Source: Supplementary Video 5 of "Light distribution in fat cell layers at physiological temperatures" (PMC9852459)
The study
The authors model how light travels through layers of packed, near-spherical fat cells, and compare the models with optical coherence tomography of human and pig fat slices and with microscopy of abdominal fat in living, anaesthetised white male rats. They also test heating, compression and an optical clearing agent.

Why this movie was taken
It appears to be one of the in vivo rat recordings, with abdominal fat exposed by laparotomy and laid on a steel surface, viewed in reflected light through a 10x objective with a monochrome camera. There is no stain or fluorescent marker; grey level is light returned from the tissue. Such videos were recorded at 25 frames per second. The caption gives only the number, so the light source (white, 517 nm green LED or 632.8 nm laser) and any treatment (none, 50 °C saline, pressing with a 200 µm fibre tip, or PEG-300) are unsure. Single panel; no clock or scale bar.

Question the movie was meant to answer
How is light distributed across a layer of living fat cells, and does the picture change during the recording?

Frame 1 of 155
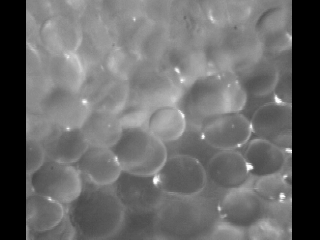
White adipocytes make up this tissue, each one storing triglyceride in what is normally a single droplet that fills the cell and squeezes cytoplasm and nucleus into a thin rim under the plasma membrane. In living fat, a sparse collagen mesh and capillaries run between the cells, delivering fatty acids for storage and carrying them away after lipolysis; I cannot identify a vessel or moving blood here. Lipid has a higher refractive index than the watery cytoplasm and interstitial fluid, so each cell should act as a small ball lens, and contrast comes from reflection and refraction alone. The recording asks where the layer concentrates light, and whether that pattern shifts as lipid, membranes or packing change.

At the start, the adipocytes look intact: outlines are smooth and closed, rounded where cells have room and oval or flattened where neighbours press on them. Their mostly even, dim interiors fit clear lipid that scatters little, while the rims return more light. The strongest glints sit on cell edges and in the crevices between neighbours, probably where curved surfaces focus or reflect light. Overlapping outlines show several cell layers, and the hazier region probably holds cells out of focus or more scattered light. One frame cannot reveal heating, compression or clearing.

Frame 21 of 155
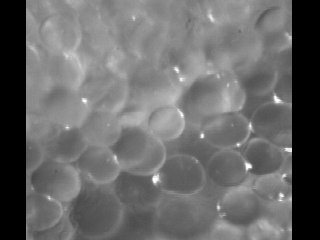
The adipocytes hold their form while the whole layer is being shaken and slowly displaced. Over these 20 frames, about 0.67 s because every sixth frame is a repeat, rounded cells stay round, flattened contacts stay flattened, and no outline opens or spills lipid, so membranes and droplets appear intact.

The cells seem almost still only because the recording appears to have been digitally steadied to follow them. The dark specks sit at nearly the same places over different fat in another video of the same study, so they are dust in the optics, not blood. Measured against them, the sheet drifts by about a tenth of a cell diameter and swings back and forth about eight times a second, by about a twentieth of a diameter. Heartbeat is one candidate, but about 480 a minute exceeds mean rates of 209 to 404 reported in anaesthetised rats (PMC4363998); vibration, or a faster rhythm undersampled by the camera, is equally open.

The brightest glints ride on the same rims and contacts, which supports their being set by the curvature and packing of lipid spheres. Thin paired lines in one crevice could be collagen or a capillary wall, without visible blood cells.

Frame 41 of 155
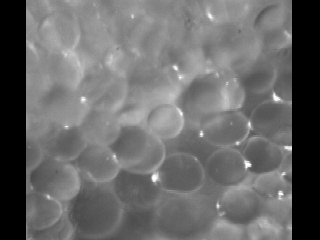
The adipocytes remain mechanically stable while the layer both drifts and oscillates as one sheet. Relative to the dust in the optics, the fat is displaced by a further twelfth or so of a cell diameter, with roughly five quick swings of about a twentieth of a diameter superimposed. Round cells, flattened contacts and the spaces between neighbours keep their form, so the cells are carried along rather than squeezed. Digital steadying hides most of this motion and passes it, reversed, to the specks, which jitter together over the cells.

The swing is rapid and regular, so slow settling cannot produce it. Heartbeat, another fast body movement or vibration of the apparatus could, with settling or a slow phase of breathing adding the drift. Some glints look doubled or combed in certain frames, as expected when tissue moves within a frame.

The glints travel with their own rims and crevices, tying them to lipid-cell curvature and contacts rather than to fixed spots in the illumination. Interiors keep nearly the same contrast, giving no sign of clearing or leakage.

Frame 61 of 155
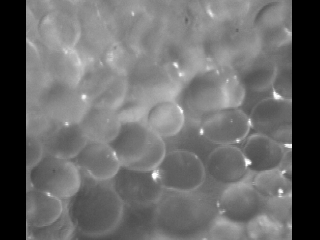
The adipocyte sheet changes course: its sideways drift reverses while its slow advance along the other axis continues. Against the dust in the optics the net displacement is just under a tenth of a cell diameter, and the rapid swing of about a twentieth of a diameter persists. A drift that turns back is harder to explain by tissue simply sliding into place; part of a breath or a stage movement fits better, though neither is seen directly.

Flattened faces between neighbours and open crevices persist, so the cells are neither squeezed nor swelling measurably. The glints again ride with their rims and contacts, and interiors stay dim. That stability fits the biology: lipolysis normally shrinks droplets over hours, far slower than the roughly 2 s recorded so far. It also argues against fresh compression or rapid clearing, though a slow or finished treatment would look the same.

The specks shift together across many cells, in a different direction from the steadied tissue, as dust fixed in the optics would; nothing here resembles capillary flow.

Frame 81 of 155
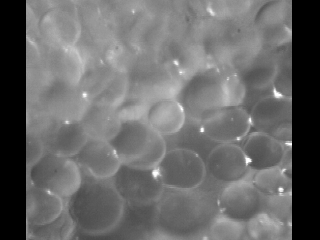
The adipocytes still move as one coherent block, drifting about a twentieth of a cell diameter on screen and nearer a thirteenth relative to the dust in the optics, without measurable swelling or flattening. Sharp cells and hazier, overlapping ones travel almost equally, so the layers appear mechanically coupled, probably by cell contacts and the collagen mesh. The hazy cells have nevertheless gained slightly, by about a hundredth of a diameter since the start, which could be a small tilt or stretch.

The rapid back-and-forth continues beneath the digital steadying, five or six swings in this roughly 0.67 s. So the tissue does move rhythmically, and the slow drift is a separate component. Eight swings a second is fast for an anaesthetised rat's heart, which leaves pulse, another fast body movement and apparatus vibration open.

The main glints keep to their rims and crevices. The shared edge between the flattened cell and the round cell beside it returns less light than at the start, probably as it leaves best focus; elsewhere rims hold. The paired lines in the crevice persist without visible blood cells, leaving collagen or a capillary wall equally open.

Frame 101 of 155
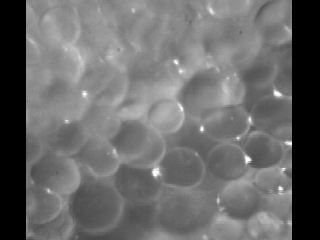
The adipocytes keep their shape while the layer's drift slows: relative to the dust in the optics, the cells advance by about a twentieth of a diameter or slightly less, against about a thirteenth over the previous interval. A fading drift fits exposed fat relaxing into place, although stage movement or part of a slow breath could look the same. The rapid swing does not fade with it, still covering about a twentieth of a diameter about eight times a second, so drift and swing probably have different causes. Neighbours move almost equally and their crevices persist, so the layer still behaves as a coupled sheet.

The brightest glints stay with their rims and contacts, but the shared edge between the flattened cell and the round cell beside it has lost roughly two fifths of its starting contrast. The rim of the largest dark cell has become about a tenth stronger. Opposite changes in different cells suggest a small shift in depth or tilt rather than clearing, which should affect all of them alike. Lipid-filled interiors stay similarly dim, with no leakage.

The dark specks move roughly opposite to the cells on screen, the mark left by digital steadying.

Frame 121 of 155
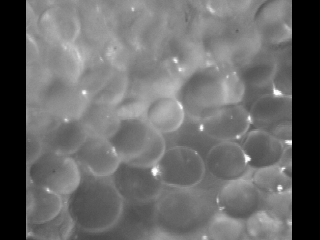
The adipocytes stay intact and mechanically coupled as the drift slows further, to about a thirtieth of a cell diameter relative to the dust in the optics. The sideways part turns back again late in the interval, its second such excursion, while the rapid swing continues unchanged. Two slow excursions roughly 2 s apart could be breathing, but two are too few to establish a rhythm, and a stage movement would look the same. Flattened contacts persist, so the layer is being displaced without measurable squeezing.

The main glints ride with their rims and crevices. The shared edge between the flattened cell and the round cell beside it has now lost about half its starting contrast, and the two outlines blend there, while the largest dark cell's rim is slightly stronger than at the start. A gradual change in depth or tilt explains these opposite trends better than clearing. The interiors are still dim, and no lipid leaks.

The dark specks shift together, partly along the cells' direction on screen, because they record both the fat's movement and the digital steadying of it; this is not capillary flow.

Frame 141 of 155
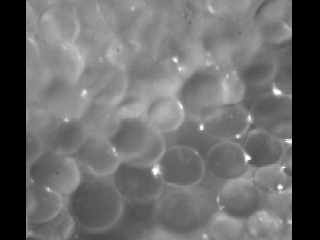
The adipocyte sheet looks almost at rest, but the fat is not quiet. On screen the cells shift together by only about a hundredth of a diameter; relative to the dust in the optics they still advance by about a thirtieth and swing back and forth by about a twentieth, roughly five times in this 0.67 s. Digital steadying cancels that motion. The slow drift continues at about the reduced pace of the previous interval, as expected if tissue is settling, though stage movement or part of a slow breath could do the same.

Flattened faces, rounded outlines and crevices keep their form through every swing, so the coupled layer moves without measurable squeezing. The brightest glints still sit on the same rims and contacts, as expected if unchanged lipid curvature sets where light is focused or reflected. The blurred edge between the flattened cell and its round neighbour stays faint, while the rim of the largest dark cell remains crisp, consistent with a small depth change rather than clearing.

The dark specks and a faint smudge over the hazy cells move together, so the smudge is also in the optics and not a vessel.

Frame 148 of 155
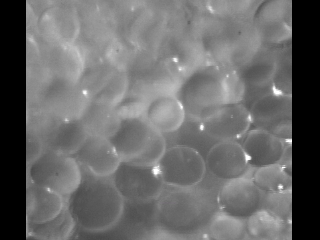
The adipocytes stay essentially unchanged over these seven frames, about 0.2 s. On screen the sheet barely moves, while against the dust in the optics it makes about two more quick swings of a twentieth of a cell diameter. Rounded outlines, flattened contacts and crevices are preserved, so the rhythm displaces the layer without visibly deforming its cells. Heartbeat, another fast body movement and vibration remain possible.

The bright glints remain on the same rims and contacts, while a tiny one within the flattened cell alternates between single and paired, probably from motion within a frame rather than a changing droplet.

Across nearly 5 s, the main points of light have followed the cells' geometry, consistent with intact lipid spheres reflecting and focusing light where they curve and meet. Weaker light did change: one contact edge faded by about half, another rim strengthened, and several interiors brightened by about 3 to 7 per cent. Movement through uneven illumination and a small depth shift could account for this, so it is weak evidence for clearing. I see no compression or leakage, but this short record cannot exclude slower change or a treatment completed beforehand.

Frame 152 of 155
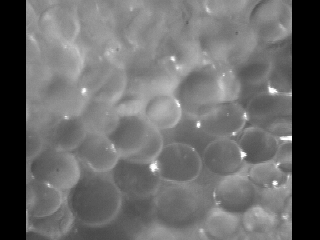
The adipocytes probably have not shrunk, although the spacing between cells, and the cells with it, contracts by about 2% in a single step between frames 150 and 151. The two frames before that step repeat the previous image. The dark specks close up by a similar proportion, so the scale of the recorded image changed, probably as digital steadying ended. Real shrinkage or outside pressure should have altered the fat alone and opened crevices or flattened contacts, yet the packing is preserved.

In the last frame the sheet shifts together by about a seventeenth of a cell diameter while the specks hold still. With the specks now fixed, as dust in the optics should be, the fat's own movement shows directly. Its size and speed match the rapid swing measured against the specks earlier, so it is more likely one stroke of that continuing rhythm than a new push on the tissue. Heartbeat, another fast body movement or vibration could drive it.

The main glints still sit on the same rims and contacts, and interiors stay dim; the widening glint where the tissue meets the frame edge is an image artefact, not new focusing.

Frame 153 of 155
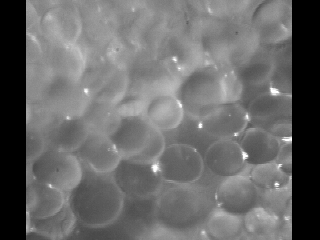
The adipocyte sheet reverses. Having swung one way in the previous frame, the cells now move back together by about a twentieth of a cell diameter in about 0.04 s, recovering roughly four fifths of that stroke. Such a quick return shows an oscillation rather than a one-way push, and it matches the rapid swing measured earlier against the dust. Slow settling cannot reverse this fast; a heartbeat, another fast body movement or vibration of the apparatus could. Sharp and hazy cells travel nearly equally, with flattened contacts and crevices preserved, so the layer is carried to and fro without visible squeezing.

The dark specks hold still while the cells slide beneath them, so this is tissue moving relative to the optics, not another rescaling of the image. The glints ride with their rims and contacts, and the tiny one in the flattened cell merely turns from paired to single again. Interiors stay dim, with no sign of clearing or leaked lipid.

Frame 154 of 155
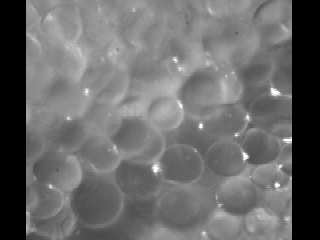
The adipocyte sheet completes its swing. It moves a further sixtieth or so of a cell diameter in the returning direction and ends almost exactly where it was in frame 151, within about a two-hundredth of a diameter. Out and back takes about 0.12 s, which agrees with a rhythm of about eight swings a second. Recovery this complete suggests the fat, or the apparatus under or above it, is being rocked elastically rather than pushed to a new place. Pulse, another fast body movement and vibration cannot be separated here, and one visible cycle adds no evidence about breathing.

Neighbours travel almost equally, with flattened contacts and crevices preserved, so the cells are carried without measurable squeezing. The dark specks stay fixed as the tissue moves, as dust in the optics should. The main glints return with the same rims and contacts, while the tiny one in the flattened cell only becomes fainter and elongated, within its usual flicker. The dim, closed interiors give no sign of clearing or lipid leakage, so even this faster movement carries the light pattern along with the cells rather than rearranging it.

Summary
White adipocytes store triglyceride in large droplets, whose refractive index exceeds that of the surrounding water. Curved, packed cells therefore reflect and refract light without any stain. Through frames 1–154, about 5.1 s because every sixth frame repeats, their interiors stayed dim and mostly even, while rims and cell contacts returned the strongest light.

The layer looks nearly still because the recording appears to have been digitally steadied. Against dust fixed in the optics, it drifted about a third of a cell diameter by frame 121 (4 s), with its sideways part reversing and the whole drift slowing. Throughout, it also swung by about a twentieth of a diameter roughly eight times a second. Between frames 151 and 154, apparently unsteadied, one such swing shows directly: out, back and almost exactly to its start. A 2% contraction between frames 150 and 151 included the dust, so it was a scale change in the recording, not shrinking fat. Mechanical coupling, probably through contacts and collagen, carried neighbours together. No cell visibly ruptured, leaked or was measurably squeezed.

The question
Light was distributed unevenly: bright points at rims and crevices, dim lipid-filled interiors, and a diffuse haze where cells overlap or lie out of focus. The main points kept to the same cells in frames 1, 61, 121, 148 and 154, so the pattern moved with tissue geometry. Weaker light did change. The edge shared by the flattened cell and its round neighbour lost about half its contrast, the largest dark cell's rim gained about a fifth, and sampled interiors brightened by about 3 to 7%. Opposite changes in different cells fit a small shift in depth or tilt, and drift through uneven illumination, better than clearing.

The movie answers the question partly. Grey level records returned light, not intensity inside or below the layer, so focusing by cells is an inference, although pig fat in transmitted light has shown cells acting as lenses (PMC9188595). Light source and treatment are unknown, and slow or already completed effects cannot be excluded.

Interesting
The rapid swing could be biological. At about 480 a minute it exceeds mean heart rates of 209 to 404 reported in anaesthetised rats (PMC4363998), but three real frames per swing also allow a faster rhythm to appear slowed. Another rat video in this study moves against its dust at about 2.8 per second, which argues against one constant vibration of the instrument. I am confident of the rhythm, not its cause. High-speed video with ECG and breathing traces would decide.

The sheet may tilt or stretch slightly. By frames 137–148 the hazy cells had moved about 8% farther than those in the centre, a lead that grew after about frame 56. Together with the fading and strengthening rims, this could mean layers at different depths shifting differently, or uneven tethering by collagen. Confidence is low, because the difference is about a fiftieth of a cell diameter. Repeated z-stacks with collagen imaging would test it.

One adipocyte near the round, darker cells has a patchy, bright surface, already present in frame 1 and seen more fully as drift brings it into view, unlike its smooth neighbours. It could be a cytoplasm-rich or damaged cell, attached stromal or immune cells, or just reflections. Confidence in any cellular cause is low. Lipid, membrane, nuclear and perilipin labels, with a macrophage marker, would distinguish them.

